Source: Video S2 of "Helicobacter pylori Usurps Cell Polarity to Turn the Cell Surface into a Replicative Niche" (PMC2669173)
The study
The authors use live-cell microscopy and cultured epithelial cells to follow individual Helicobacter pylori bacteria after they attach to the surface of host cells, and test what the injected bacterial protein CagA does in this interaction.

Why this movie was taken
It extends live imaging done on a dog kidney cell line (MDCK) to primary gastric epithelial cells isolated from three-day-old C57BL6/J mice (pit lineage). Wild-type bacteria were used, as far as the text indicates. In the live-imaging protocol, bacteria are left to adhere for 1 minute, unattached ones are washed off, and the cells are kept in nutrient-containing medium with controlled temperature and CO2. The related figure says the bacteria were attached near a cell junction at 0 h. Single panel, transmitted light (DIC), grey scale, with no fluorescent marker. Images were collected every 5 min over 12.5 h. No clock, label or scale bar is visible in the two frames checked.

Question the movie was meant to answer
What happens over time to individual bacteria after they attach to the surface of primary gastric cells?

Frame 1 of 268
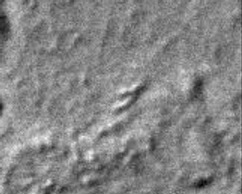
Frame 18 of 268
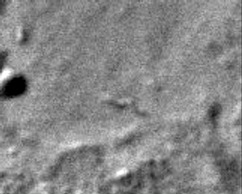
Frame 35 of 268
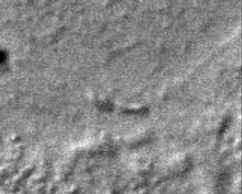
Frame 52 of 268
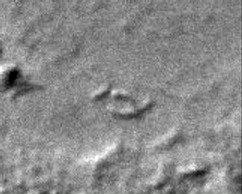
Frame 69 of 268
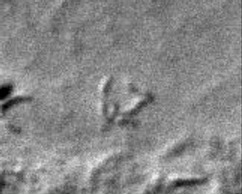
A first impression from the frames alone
Two attached H. pylori give rise to a coherent microcolony on the primary pit cell surface. Frames: two rods are present at frames 1-19. There are about four by frames 46-52, a closed polygon with side pieces by frames 61-72, and a branched network by frames 80-95. New segments appear in contact with older ones. Established: attached H. pylori can grow on epithelial surfaces in culture. Inference: the host surface supports repeated division and most daughters are retained. The visible count barely changes over about the first 30 frames, so there may be a lag before growth. No septum is resolved.

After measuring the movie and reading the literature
Attached stomach bacteria multiply where they sit
In this one film, two Helicobacter bacteria stuck to a mouse stomach cell become a loose group of about ten, most likely by dividing in place, which is what the source paper already reports from the same film.

Helicobacter pylori sticks to the stomach lining and forms small clusters. These could come from division in place, from clumping, or from new arrivals. The tests that would decide it, such as two-colour founders, a division marker or a focus stack, cannot be run on this single grey-scale movie. Nor is there any cell-free, fixed-cell or mutant movie.

What is seen, in one colony from one movie, is clear. Two rods lie on the smooth cell beside the ridge, three to four are visible by frames 41-52, a polygon with side pieces by about frame 70, and about ten by frames 90-95. Segmented area rose from a median of 314 px to 1835 px while a blank patch stayed near zero; early masks catch some ridge, so the ratio is approximate. The decoded file is one sequence played twice, with 118 unique images.

Does growth precede the new segments? In one of two founders, yes: the left rod lengthens from about 17 to 27 px over frames 10-28, at three thresholds and independently of contrast. The right rod shows no such rise; its trace breaks up at low contrast and is long only by frames 33-39. Total area does not rise before frame 36. The left trace then falls to 6-8 px, too short for a daughter, so tilting also plays a part. A real lag before growth is therefore weakened but not excluded, at about 25%.

Division with local retention remains the best explanation, about 88%. One or two recruited bacteria are possible: a lower piece lies apart at frames 71-77 and other bodies pass. The paper's three MDCK movies all show increase in place (3 of 3). That the host surface supports the growth is untested here, since the medium contains all the nutrients required.

The paper already reports the finding. It states that the bacteria form clonal microcolonies on primary gastric cells, prints three images from this sequence in Figure 1C, and plots replication times in Figure 1F, median 196 min; the panels match frames of about 13, 51 and 79. Timing is a loose end: the figure's hours imply about 9 min per unique frame, not the captioned 5. Area doubling is 195-199 min on the figure's clock and 107 min on the caption's.

Later work extends the idea to host iron and to clonal islands in mouse glands. The open shape of this colony is mildly interesting but is one case. The finding is real, ordinary and already published.

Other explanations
1. Recruitment supplies most segments: about 6%. For: passing bodies (frames 10, 43), arrivals in S3, the free piece at frames 71-77, and no measurable elongation of the right rod. Against: unattached bacteria were washed off; growth is progressive; the left rod lengthens before the count rises. One or two recruited segments: about 25%, compatible with the main explanation.
2. Bacteria already present but out of focus come into view: about 5%. For: dark blob or tilted bodies at frames 34-39, unstable rod lengths at 29-39. Against: about five-fold area growth sustained over some 60 frames.
3. A true lag in the first 30 frames: about 25% (separate question). For: flat count and area; right rod shows no lengthening. Against: left rod lengthens in frames 10-28; with the figure's clock the interval from frame 13 to the first extra segments (about 2.5-4.5 h) is within the paper's range for one cycle, roughly 100-300 min (read by eye from Figure 1F). Time before frame 1 is unknown.
4. Noise, drift or display artefact: under 1% (blank control flat).

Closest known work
Nearest: PMC2669173 (opened; the source): same movie, same conclusion. Nothing biological is left as new; this check adds an area curve, one elongation trace and the loop and timing caveats.
PMC6497225 (opened passages): few founders make clonal islands in mouse gastric glands, using two-colour inocula; same idea in vivo, at gland scale.
PMC3093365 (opened passages): same group; microcolonies on MDCK using host iron; not live primary cells.
PMC8910101 (opened passages): mouse gastric epithelial cells resist CagA delivery; a caution against reading this colony as a CagA effect.
PMC9535007 (opened passages): preferential attachment to pit cells; passages read did not show surface division.
PMC5856753 (opened passages): polar adhesion shapes E. coli and Pseudomonas microcolonies; a lead only for the open network.

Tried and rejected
Skeleton length and piece number as a count: DIC shading splits rods and the ridge leaks into masks. Area after frame 95: window clips the group near the refractile mass. Elongation of the right rod: no rise at frames 10-28 at any threshold, trace fragmented. Left-rod trend over the full 10-30 (0.29, p = 0.23) and 10-39 (-0.22, p = 0.26) is absent; the cut at frame 28 was chosen after seeing the drop. The frame 29-30 drop as a division event: withdrawn, pieces too short. Fast growth from the 5 min caption: conflicts with the figure's hours. Five literature searches gave no earlier live record on primary cells.

